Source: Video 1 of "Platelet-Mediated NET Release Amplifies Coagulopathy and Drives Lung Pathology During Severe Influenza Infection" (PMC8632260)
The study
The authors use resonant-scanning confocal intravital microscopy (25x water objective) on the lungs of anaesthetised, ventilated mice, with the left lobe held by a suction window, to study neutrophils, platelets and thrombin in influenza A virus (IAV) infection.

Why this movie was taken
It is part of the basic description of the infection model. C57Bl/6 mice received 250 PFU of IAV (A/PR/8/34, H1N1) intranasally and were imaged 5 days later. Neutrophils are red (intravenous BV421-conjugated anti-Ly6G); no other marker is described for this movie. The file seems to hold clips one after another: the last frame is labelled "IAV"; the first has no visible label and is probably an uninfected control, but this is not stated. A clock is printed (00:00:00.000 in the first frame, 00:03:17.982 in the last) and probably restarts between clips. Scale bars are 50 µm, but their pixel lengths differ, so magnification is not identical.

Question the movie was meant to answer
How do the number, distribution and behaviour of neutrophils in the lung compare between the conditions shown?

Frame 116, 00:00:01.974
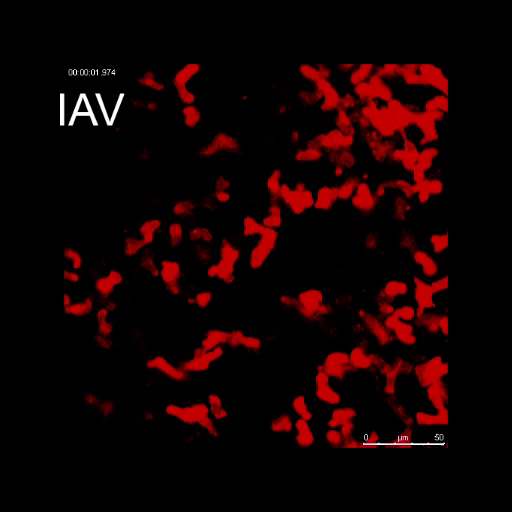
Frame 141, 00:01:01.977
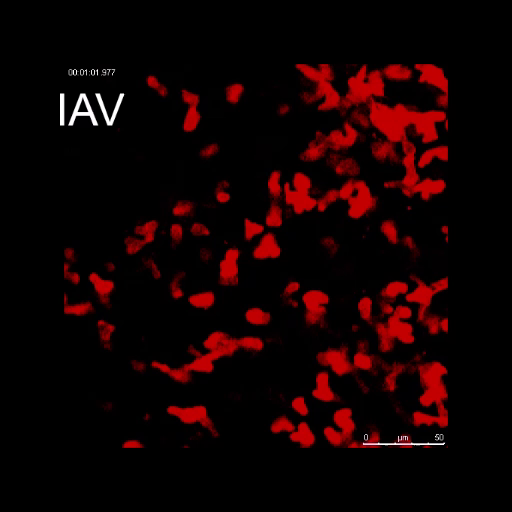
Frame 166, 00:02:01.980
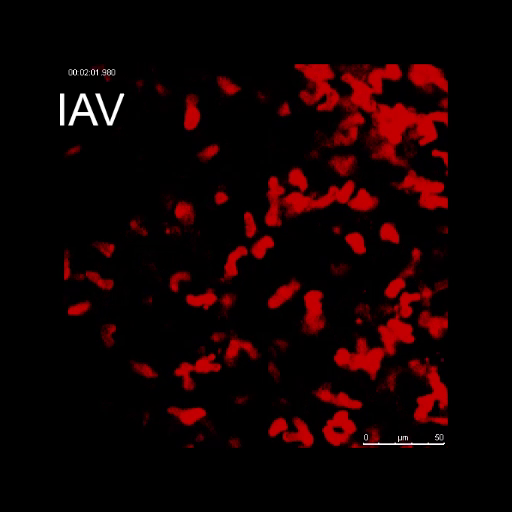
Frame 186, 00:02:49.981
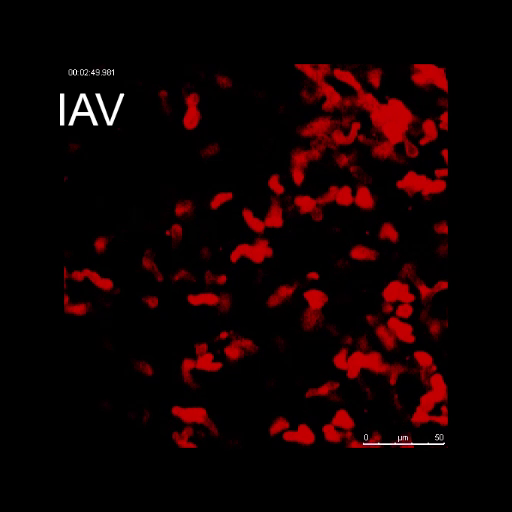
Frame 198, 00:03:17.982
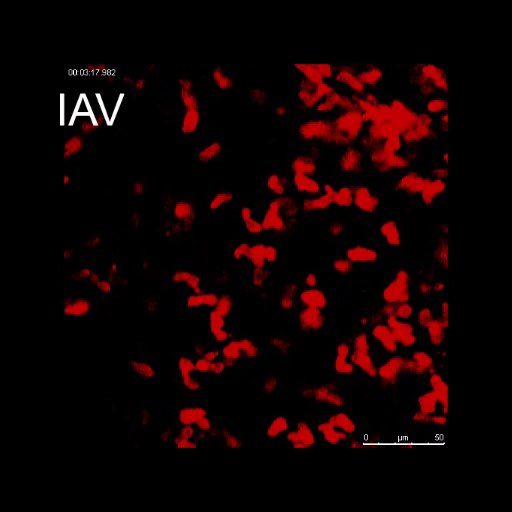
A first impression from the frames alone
A neutrophil strand below the mass parts in two, leaving a hollow teardrop tethered to the mass for about two minutes. Seen: at 1:02 one continuous labelled strand, roughly 35 µm long by eye, joins the dense mass to the cluster below. By 1:16 it has a gap. The upper part is a rounded bulb and the lower part is a stalk on the cluster, which shortens by several µm over the next sampled views and is gone by about 2:08. The bulb becomes a hollow-looking teardrop, tail toward the mass, at nearly the same spot from 1:16 to 3:04. It dims at 2:02 and returns. The notes mention the strand forming but not its break or the lasting teardrop. Known: flow can draw adherent neutrophils into membrane tethers and elongated trailing ends, which can break off. Inference: this may be one stretched cell pulled apart, two cells separating with recoil, or a membrane-bound remnant anchored to the mass. Staying put for so long, it was not simply swept off by flow. A depth change could open an apparent gap, but the retracting stalk and the reappearance of the same shape make that less complete as an explanation.

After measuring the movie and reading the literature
A neutrophil withdraws from a dim, still neighbour
In one influenza-infected mouse lung, a strand of neutrophil label that seems to tear in two looks more like a bright cell's end drawing slowly away from a dim, still object whose stem was already there, with its later fading mostly due to focus; this was seen once.

This is one event in one clip of one mouse, in one marker and one plane. The tests that would settle it (z-stack, membrane reporter, nuclear dye) cannot be run, and the other movies are too short or contaminated to look for a repeat.

The visible event is real. At 1:02 a labelled column about 35 µm long joins the neutrophil mass to the cluster below; by 1:10 a dark gap crosses it and grows from 2.5 to 8.9 µm over 48 s. A teardrop stays above, its lower edge at the same height to 3:04.

Its history fits tearing poorly. From the first infected-lung frame a dim stem already descends from the mass at the same position into a saturated V-shaped cell that hides the place where the head later appears. The bright body's upper edge creeps down from 0:34, before any gap. It then retreats at 7.7 µm/min (r=0.99) while the teardrop's edge moves at 0.004 µm/min. Breaking flow tethers jump in under a second. In the same clip, 15 of 38 other tracked objects have an edge moving at least this fast for about 24 s, a generous comparison because the fastest edge was taken. I infer that the end of a bright cell withdrew from a dim, stationary neighbour and uncovered it.

Several measurements limit this. The lower cluster as a whole hardly moved and its labelled area fell, so I cannot say that the cell crawled off, nor that the whole stalk was drawn into it. Only 1 of 30 isolated cells had a net speed above 7.7 µm/min. Before the separation the stem tapers into the bright cell like a tail. The teardrop may therefore be that cell's own retained tail, a known kind of event in other vessels, although its 8 x 15 µm size and lower brightness make a separate cell more likely.

The fading and return are mostly focus. They follow an immobile speck (Spearman 0.90) and coincide with steps that alter the whole field. The largest such step, at 0:32-0:34, precedes the strand, so its formation is partly a change of section. No such step occurs when the gap opens. The hollow look is weak early and clear late; a surface antibody gives a rim anyway.

The paper describes none of this in its five figures, the supplementary pages viewed or the searched text; it reports more crawling and elongated neutrophils after infection. The observation is partly confirmed. Separation of two bodies is supported; recoil and an anchored remnant are not shown. Interest is low.

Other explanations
1. Tail of the bright cell, pinned at the mass, detached and rounded up (about 22%). For: tapering in frames 120-129; the labelled area of the lower cluster falls (317 to 264 µm2, r=-0.59) instead of being kept as the stalk shortens, so full withdrawal into it is not demonstrated (saturated, noisy); stretched uropods and deposited fragments are known. Against: brightness step, no recoil, large bulb.
2. Elastic tearing or a flow tether breaking (about 4%). Against: tethers break with a sub-second jump; here slow retreat and a fixed bulb. Sampling at 2-4 s could miss the release itself.
3. Focus alone opens the gap (about 6%). For: whole-field steps at 129/130, 165/166, 192/193; the strand look begins after the first; the falling cluster area fits some depth change. Against: no such step at 144/145, smooth widening with bulb and speck steady until about 1:50.
4. Anuclear cytoplast: no nuclear label, untestable.

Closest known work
Nearest opened: PMC13694715 (passages): stretched uropods tethered to endothelium and deposited neutrophil fragments in venules; same kind as rival 1, other tissue, identity properly shown. 
PMC10431918 (opened, passages): CD31-dependent uropod detachment of extravasating neutrophils. 
PMC4928115 (opened, passages): flow tethers 2-30 µm, breaking with a jump; faster. 
PMC13419584 (opened, passages; preprint): elongated motile cytoplasts in inflamed lung capillaries; needs a nuclear label. 
PMC8632260 (opened, source): crawling and elongation counts. 
PMC10906226, PMC11615809, PMC12126238: abstract openings only. 
Dedicated papers on elongated neutrophil-derived structures and on trails in influenza were not returned by the searches, so remain untested leads. 
Left as new: nothing demonstrated; only one unresolved example in influenza lung.

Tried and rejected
My first wording, that the bright cell 'crawls away', was dropped: whole-cluster motion did not support it, and 7.7 µm/min is exceeded by 1 of 30 isolated-cell net speeds. First drift test included the static overlay, repeated on a cropped field. First clock montage missed the clock, repeated in a check. A badly placed crop was not used. Threshold edges jumped in a few frames, so they were redone with interpolated crossings. Cluster left edge and right edge gave no consistent motion; bottom of cluster +2.1 µm/min but bottom under the stalk -1.8 µm/min. Remote-pixel correlation had undefined values; at least 65% of pixels had |rho|>0.3 against 3% in shuffled data, with both signs. Edge comparator uses the best of four edges and any window, so it favours high values.

